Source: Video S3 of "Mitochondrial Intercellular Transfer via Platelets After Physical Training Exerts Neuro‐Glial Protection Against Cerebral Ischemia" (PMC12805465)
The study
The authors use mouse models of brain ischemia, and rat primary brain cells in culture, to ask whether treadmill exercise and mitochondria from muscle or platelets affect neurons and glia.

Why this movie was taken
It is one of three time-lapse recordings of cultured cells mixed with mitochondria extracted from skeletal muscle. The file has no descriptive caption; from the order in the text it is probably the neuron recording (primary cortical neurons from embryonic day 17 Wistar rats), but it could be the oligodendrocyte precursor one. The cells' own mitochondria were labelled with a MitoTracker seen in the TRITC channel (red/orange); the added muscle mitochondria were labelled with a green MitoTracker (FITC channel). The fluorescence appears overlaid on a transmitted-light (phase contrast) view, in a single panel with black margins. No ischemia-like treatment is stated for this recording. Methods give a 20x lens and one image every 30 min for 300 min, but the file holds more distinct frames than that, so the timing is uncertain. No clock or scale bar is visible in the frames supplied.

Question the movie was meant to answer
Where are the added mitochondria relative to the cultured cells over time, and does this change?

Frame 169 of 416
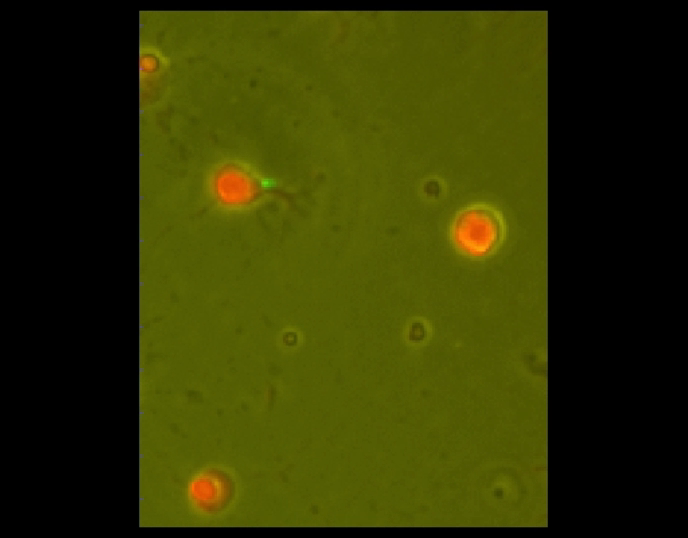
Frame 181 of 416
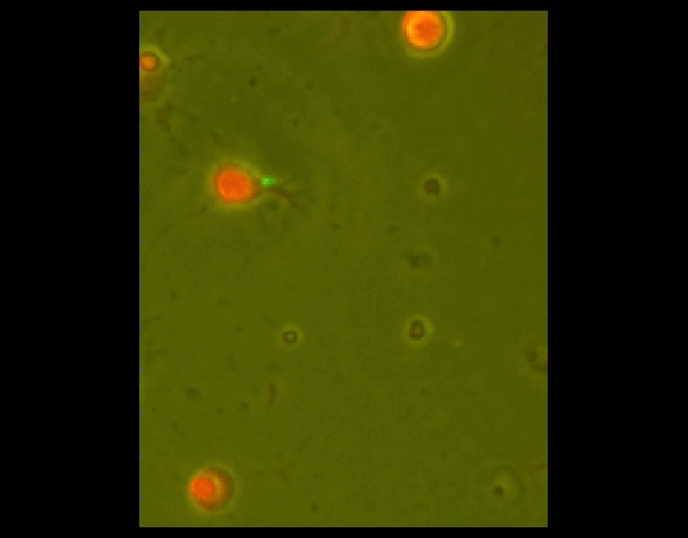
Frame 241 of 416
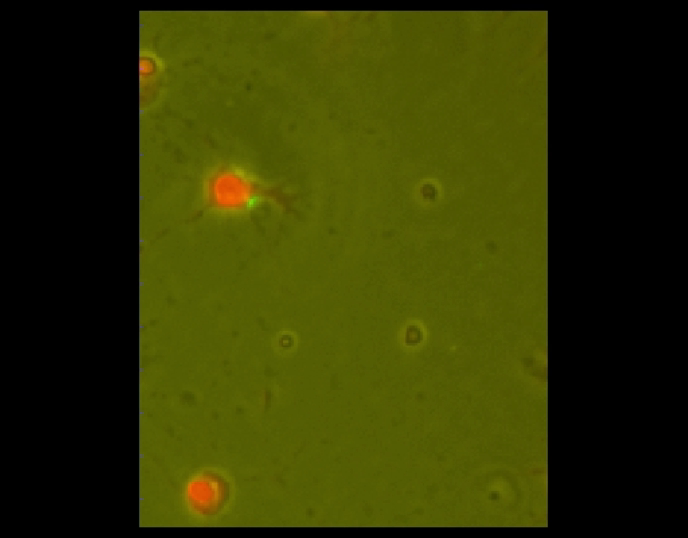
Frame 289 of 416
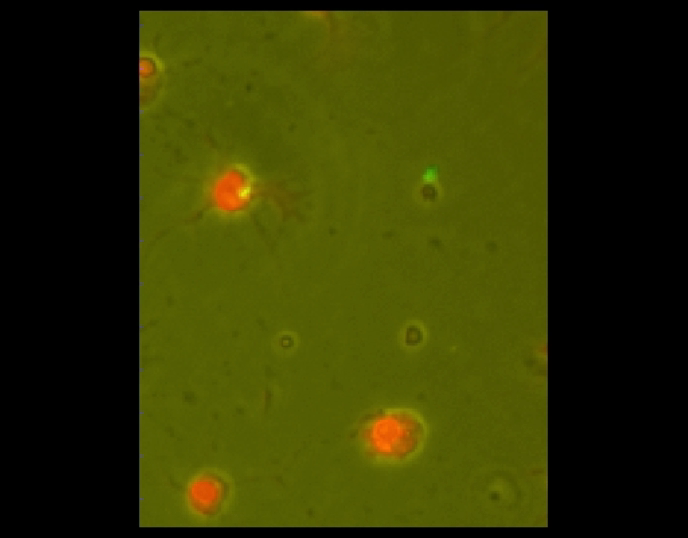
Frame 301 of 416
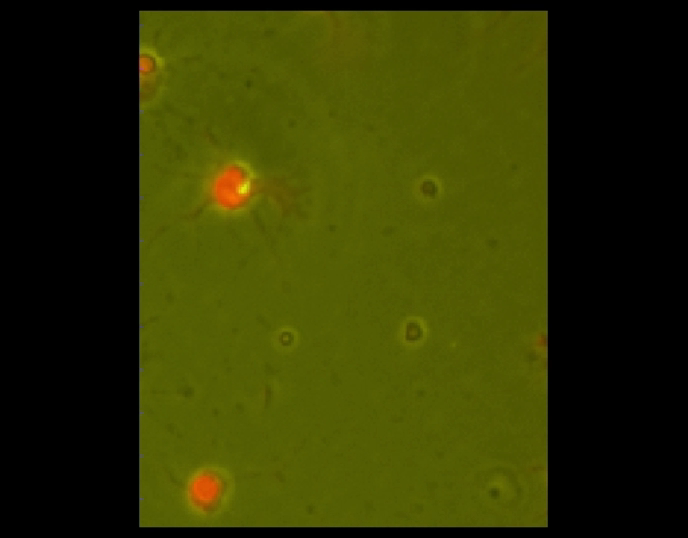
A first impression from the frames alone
One retained donor cluster moves stepwise inward, from process base to within the soma outline. After staying beside the process base from frame 61 to 205, the FITC cluster crosses to the other side of the base by 217. It then advances over successive images to the soma rim and into the soma outline (about 269-289) and does not return outward, while the soma barely shifts beyond the field drift. Random drift would more likely reverse or detach the clump. Rearward surface flow, an engulfing ruffle or an endocytic compartment could each carry it. The long surface residence before rapid inward movement suggests that binding and inward transport may be separate steps. There is only one example, and projection cannot show entry.

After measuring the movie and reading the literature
Stuck mitochondria clump later moves onto cell body
In one cell, a clump of added muscle mitochondria sat beside the base of a process for about twelve images, switched sides, then moved step by step onto the cell body; whether it went inside cannot be told, and the source paper already prints this sequence as stills.

The tests that would show entry or a mechanism (z-stack, surface quencher, inert beads, actin block, donor-free control) do not exist for this movie, and the claim rests on one clump on one cell.

Within that limit the first reader saw a real event. The movie is 35 images, each held for 12 file frames. A green clump of muscle mitochondria arrives at the base of a process at frame 67, shifts to its upper side by 79, and then keeps its distance from the soma centroid for 12 images (SD 0.24 px). Between 211 and 223 it jumps 18 px to the lower side. Distance then falls at 8 of 8 steps, from 33 to 12 px, while the soma hardly moves. Its centre crosses the red soma edge between 247 and 271 and lies 5-8 px inside it from 283 to 307. Random directions give such a run in 0.15% of trials, though this track was picked after the fact. The other two green objects detected are each gone by the next image.

Several measurements speak against a clean story. The clump had already switched sides once. After 307 it goes no deeper and slides along that side of the soma. Its green signal falls by more than half at 67-79, nearly doubles over the soma and halves again by 403, so a phase-bright crease that opens beside it as the process fans out is probably mixed into the yellow spot. A clump lying in that fold, or on top of the cell, would look much the same.

The astrocyte movie has one similar course: a clump held about 90-104 px from a soma, then moved about 105 px relative to neighbouring cells while the soma moved 20-27 px. In the neuron movie only 1 of 5 clumps clearly moves in. I favour a surface-tethered clump moved by the cell; internalisation is slightly less likely than not.

The source paper already shows this: Fig 5C, OPC row, appears to print five stills of this clump in the same order, captioned as migration into the cell body. That makes the movie the oligodendrocyte precursor recording. The 10 min interval in the legend gives about 110 min of dwell and 80 min of approach; Methods say 30 min. Attachment, engulfment and inward movement of isolated mitochondria were filmed in other cells, with ruffles and macropinosomes implicated, and surface carriage before entry is known for virus particles. What is left is a measured dwell and approach for one clump, an untested hint that binding and transport are separate steps.

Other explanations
1. The clump stays outside, on top of the cell or in a cleft beside the soma, as the cell flattens or folds (about 40%; compatible with tethering). FOR: off-centre, slides along the margin, continuous with a phase-bright crease from 283, apparent green rises to 9515 then falls to 4513. AGAINST: red beneath it equals soma red, but blurred widefield red cannot exclude this.
2. Passive drift with chance re-sticking (about 8%). FOR: two side switches, one plane. AGAINST: 0.15% by a random-direction null (post hoc); unattached clumps vanish.
3. Soma or field movement, or frame duplication (under 5%). AGAINST: drift corrected; soma moves about 2 px, radius +0.8 px.
4. The clump at 223 is a new one (about 10%). FOR: 18 px jump in one interval. AGAINST: one leaves exactly as one arrives, with similar peak (204 and 204) and summed green (5212 and 4827).
5. Dye leak into host mitochondria. It cannot move a compact clump, though it may affect diffuse green in Figs 5B and 6B.

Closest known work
Nearest overall: PMC12805465 (the source; opened): same clump and path in Fig 5C; no kinetics.
Nearest other: PMC4190914 (opened, passages): time-lapse every 5 min for 6 h; endometrial mesenchymal cells 'recognize and engulf actively' isolated mitochondria attached to their surfaces, which then gather around the nucleus; macropinocytosis implicated. Same order of events, other cell type. Left as new: only a measured dwell and approach for one clump on one OPC.
PMC5634993 (opened, passages): isolated mitochondria on osteosarcoma cells engulfed by actin-rich ruffles, with confocal z-views; has the evidence of entry that this movie lacks.
PMC2518865 (opened, passages): papillomavirus outside the membrane is carried along protrusions by actin retrograde flow to the cell body before entry, and coated beads are cited as doing likewise; bind, transport, enter is already known for other cargo.
PMC13030966 (opened, passages): MitoTracker transfers without mitochondria; labelling caveat.
PMC9534756 (opened, passages): OPCs engulf synapses, by phagocytic means; different cargo.
PMC9889886 (abstract only, not opened): OPCs ingest axons.

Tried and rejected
Field drift and soma growth as causes (rejected). Treating 416 frames as time points (rejected: 35 images). Separating FITC from phase-bright signal over the soma: not possible, red is near saturation and phase shares the green channel. Following clump identity by summed green: failed, signal is not conserved. A green-minus-red detector loses the clump over the soma, so its absence there is not evidence. Video S2 as a single-cell test: somata not resolved. Cumulative registration in Video S1 was re-checked against neighbouring cells. The search for OPC uptake of isolated mitochondria gave no direct match (weak negative). PMC8948238: opened, search words matched nothing, not used.

